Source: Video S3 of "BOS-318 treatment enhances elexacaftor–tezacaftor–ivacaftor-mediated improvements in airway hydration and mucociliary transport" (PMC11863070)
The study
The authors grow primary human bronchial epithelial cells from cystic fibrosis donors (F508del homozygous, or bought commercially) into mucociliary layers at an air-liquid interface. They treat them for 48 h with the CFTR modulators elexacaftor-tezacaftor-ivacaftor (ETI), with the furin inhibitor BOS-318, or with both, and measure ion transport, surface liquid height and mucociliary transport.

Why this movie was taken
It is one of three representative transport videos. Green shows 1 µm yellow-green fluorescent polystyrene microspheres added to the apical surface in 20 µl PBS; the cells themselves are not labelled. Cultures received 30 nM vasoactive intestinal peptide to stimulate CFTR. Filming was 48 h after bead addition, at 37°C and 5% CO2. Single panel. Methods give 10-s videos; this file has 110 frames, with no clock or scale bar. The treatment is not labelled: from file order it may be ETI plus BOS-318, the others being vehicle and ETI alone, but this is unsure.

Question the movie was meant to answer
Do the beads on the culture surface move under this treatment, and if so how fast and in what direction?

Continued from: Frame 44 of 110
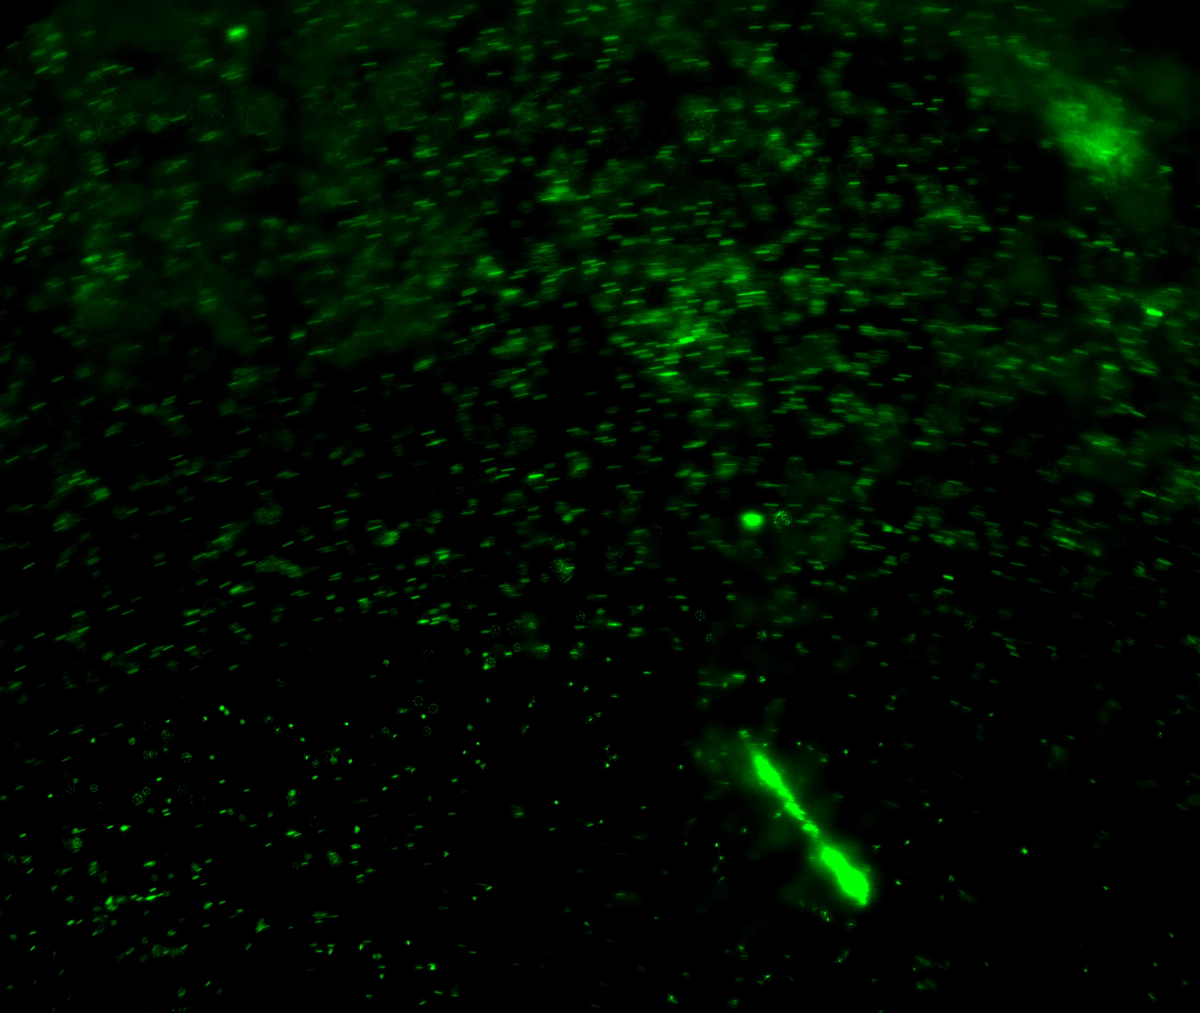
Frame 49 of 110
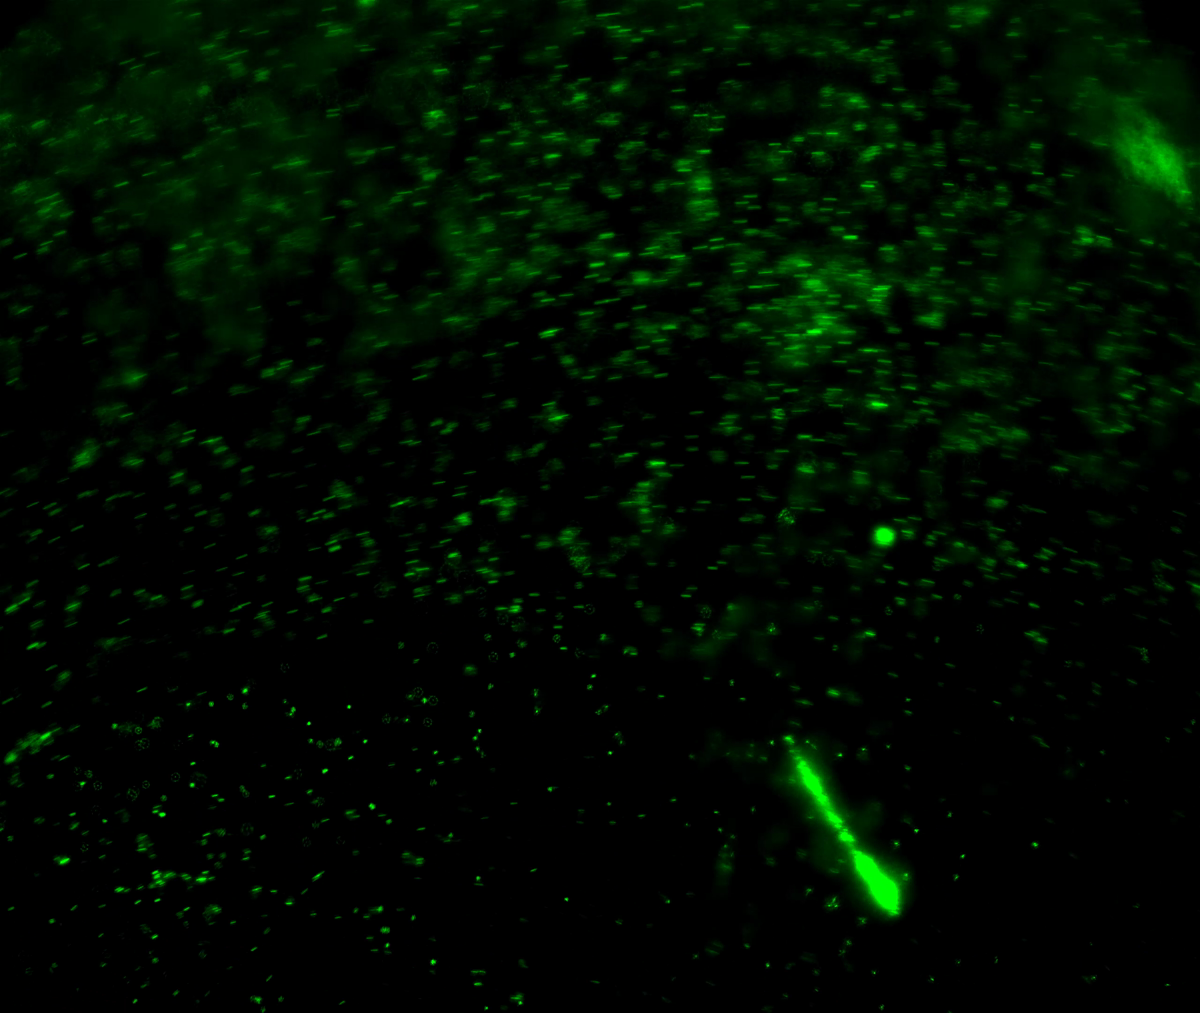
The cilia are moving mucus in a layer separate from some of the beads, and the test set up last time supports this. The compact clump crosses straight over the ring-like bead without slowing, and the bead barely shifts as the clump passes. Had they shared a height, a collision or some dragging would be likely, so they probably lie at different depths. Which is uppermost remains unclear.

The compact clump and a loose bead group farther out travel almost equally far, over three times as far as the strand. The loose beads close beside the compact clump still move only about two-thirds as far as it does. At least three speeds thus coexist on this patch: clump, loose beads and ring-like bead.

The strand turns about five degrees clockwise at nearly constant length, its trailing, outer end covering more ground than its leading end. Faster flow on the outer side would turn a cohesive gel this way. The outer diffuse clump, now reaching the field's edge, travels over one and a half times as far as the strand. A new elongated aggregate enters upstream, aligned with its rising path.

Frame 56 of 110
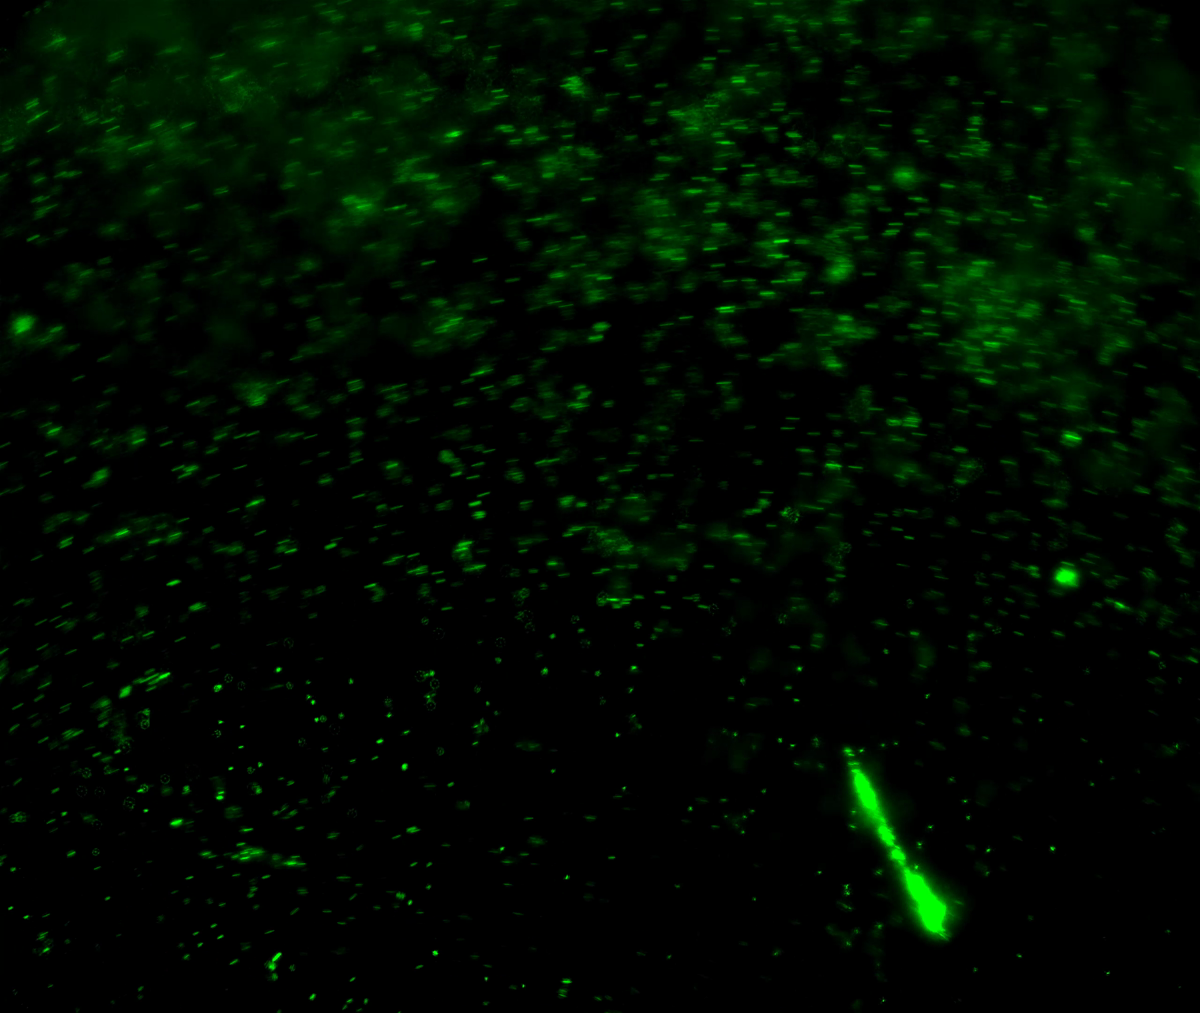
The cilia keep driving the liquid clockwise, and the compact clump now traces the bend itself: having risen and levelled off, it heads downward without slowing. It covers about three and a half times the strand's distance, much as in the last interval, so this gap has stopped widening. It also still outruns the loose beads beside it by about half, which again suggests that it rides at a faster height.

A small clump slips past just outward of the strand's tail at about twice its speed. The strand's own two ends differ far less, the tail slightly leading, and the gel turns only about four degrees at constant length. Many streaked beads close to the strand move at nearly its own pace, so it probably drifts with its local liquid; the passing clump may ride higher or lie in a steep outward gradient.

The elongated aggregate that entered upstream moves more than two and a half times as far as the strand and turns clockwise with its path, staying roughly flow-aligned. The ring-like bead behind the compact clump hardly shifts, but it has been creeping slowly along the stream throughout, so it is not firmly stuck. Beads near the strand's leading end creep forward.

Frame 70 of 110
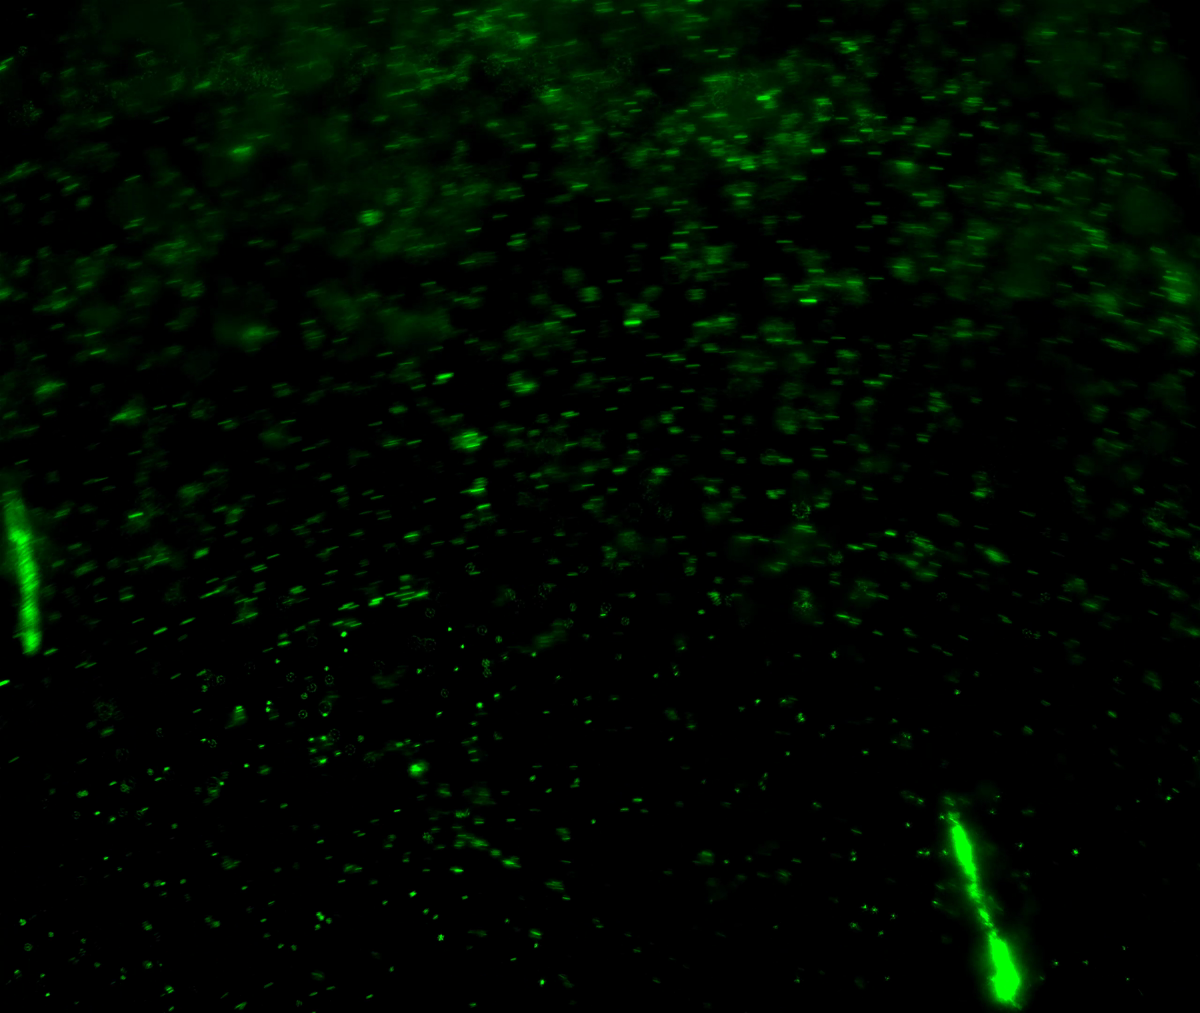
The cilia keep driving the mucus clockwise, and a second cohesive strand now arrives upstream. It travels broadside, and fine stripes across it are probably embedded beads smeared along its motion, as expected for mucus gel that has trapped them. The compact clump left the field still moving more than three times as fast as the first strand.

The first strand turns about ten degrees clockwise at nearly constant length, its outer end again slightly ahead, so its beaded neck still transmits force. If it turns roughly as a rigid piece, its pivot lies a few strand lengths inward, outside the field, which supports my earlier placement. A bead ahead of it creeps only about a fifth as far, again fitting a slower layer.

The elongated aggregate noted earlier moves about two and a half times as far as the strand and spreads into a looser row of beads. Shear may be separating weakly bound mucus, though tilt or focus could contribute.

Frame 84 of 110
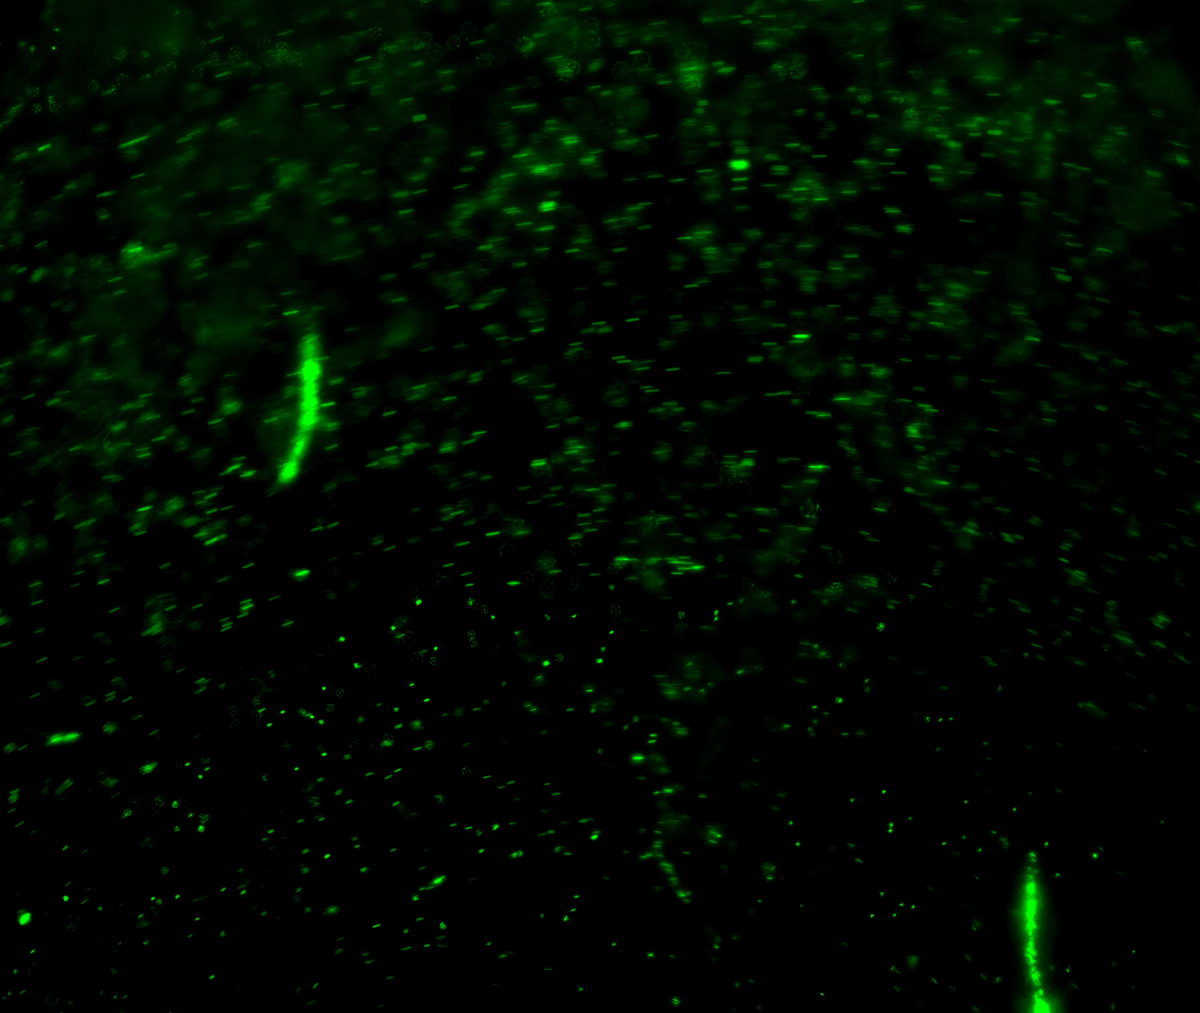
The cilia keep the liquid turning clockwise, and the second strand shows that cohesive mucus can travel at nearly full speed. It covers more than three times the first strand's distance, matching the loose beads around it and about nine-tenths of a mid-band clump's distance. Being a strand therefore does not itself explain slowness.

Along its way the second strand turns about 16 degrees clockwise at nearly constant length, its inner end falling behind so that it bows forward. Faster liquid outward would bend flexible gel this way. Bead groups between the strands also move progressively faster outward, from roughly twice the first strand's pace upward, with speed levelling off farther out. Nearness to the pivot therefore probably explains most of the first strand's lag.

The swirl is not constant in time, however. Loose beads just inside the band now crossed by the second strand run about a quarter slower than beads at that distance did at the start, while those farther out run faster, so the fast band has broadened outward. Depth still matters, since a ring-like bead in the fast band barely shifts and sharp slow beads on the inner side keep drifting outward across the stream. The first strand, turning similarly, is now leaving the field.

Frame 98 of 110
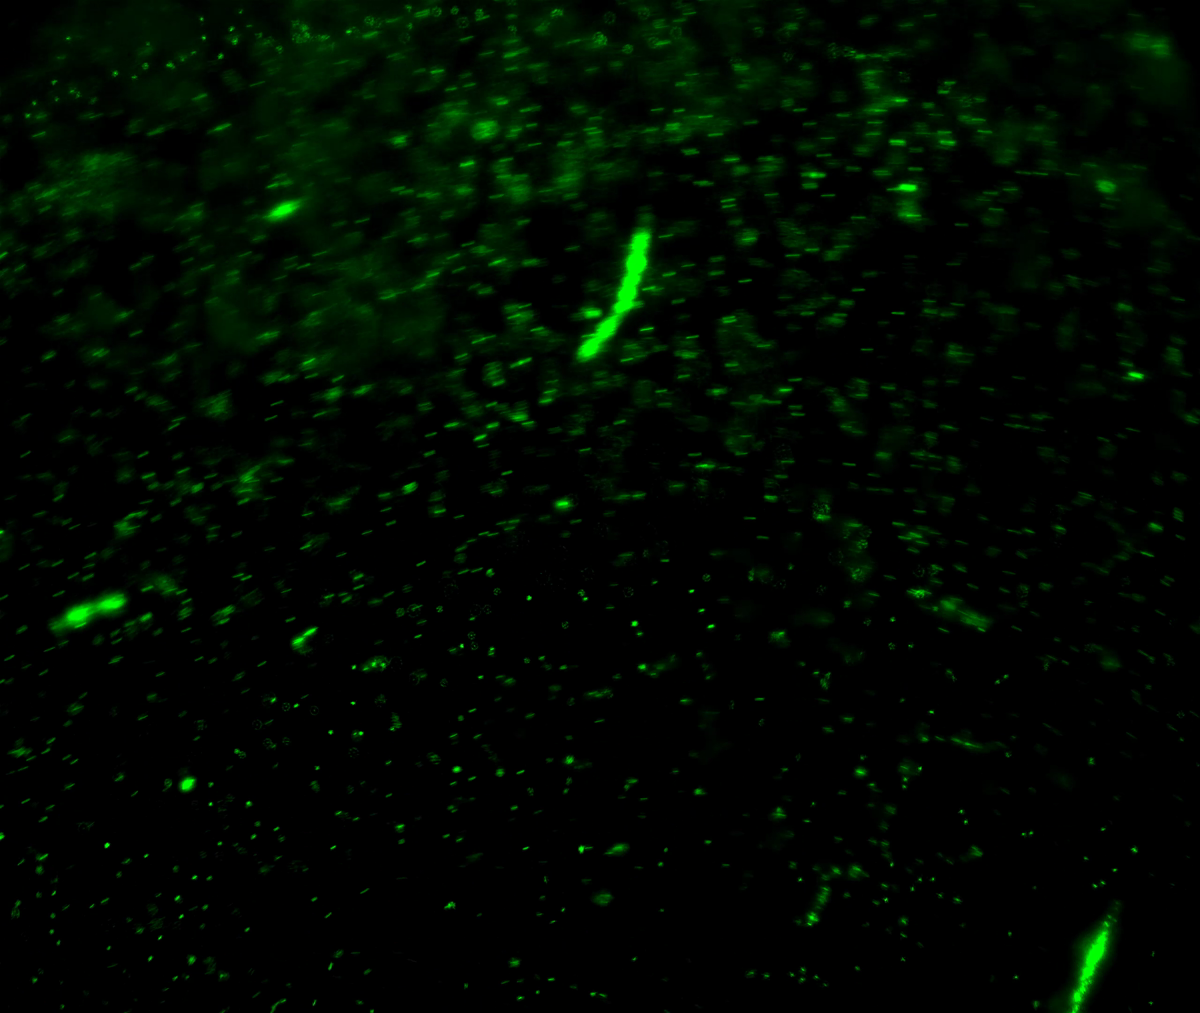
The cilia keep the liquid circulating clockwise in even steps, and the second strand's passage firms up the view of a speed gradient that levels off. The small round clump upstream and inward travels about two-thirds as far as the second strand, the clump just inward of that strand nearly as far as it does, and mid-band clumps only slightly farther. A clump newly entered farther out also adds little. That fits slow flow near the pivot, with local ciliary drive capping speed elsewhere.

The second strand turns another 15 to 20 degrees clockwise and stays bowed. Its faint outer tip retracts while the rest sharpens, probably through tilt or focus rather than contraction. What remains visible of the first strand turns roughly 25 degrees as it leaves, about twice its previous turn, as expected on a tighter path.

One small elongated clump instead swings counterclockwise by some 40 degrees, steeper than its path. Neither the swirl nor outward shear predicts this, so tumbling in depth or an uneven local current may be acting.

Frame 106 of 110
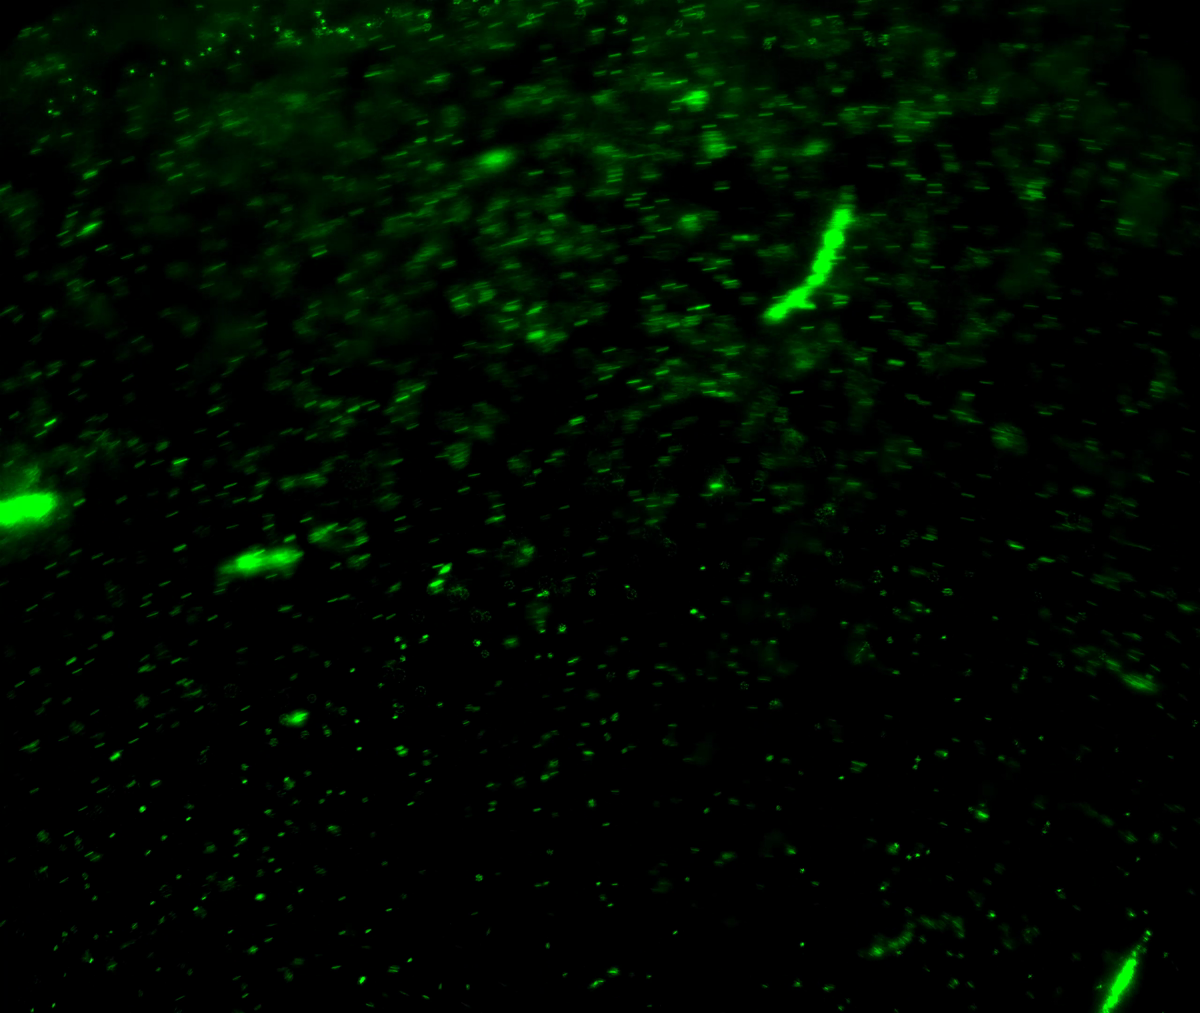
The cilia keep the surface liquid turning clockwise in even steps, and mucus now rotates most where flow is slow. A loose beaded aggregate inward of the second strand, nearer the pivot, swings roughly 35 degrees clockwise while travelling less than half as far as that strand, which turns only about 6 degrees. Slow liquid near a pivot, with speed rising outward, would spin soft mucus this way.

A small clump just behind the second strand's inner end catches up, disappears against it and protrudes from its leading side. It probably slides over or under the gel in slightly faster liquid, though brief sticking is possible. That end also hooks further back, as uneven drag could produce.

The small elongated clump continues its odd counterclockwise swing and now resolves into two pieces, so loosening may contribute alongside tumbling. A larger bright aggregate enters upstream on a climbing path: transport is still delivering bulky mucus, with no sign of stalling.

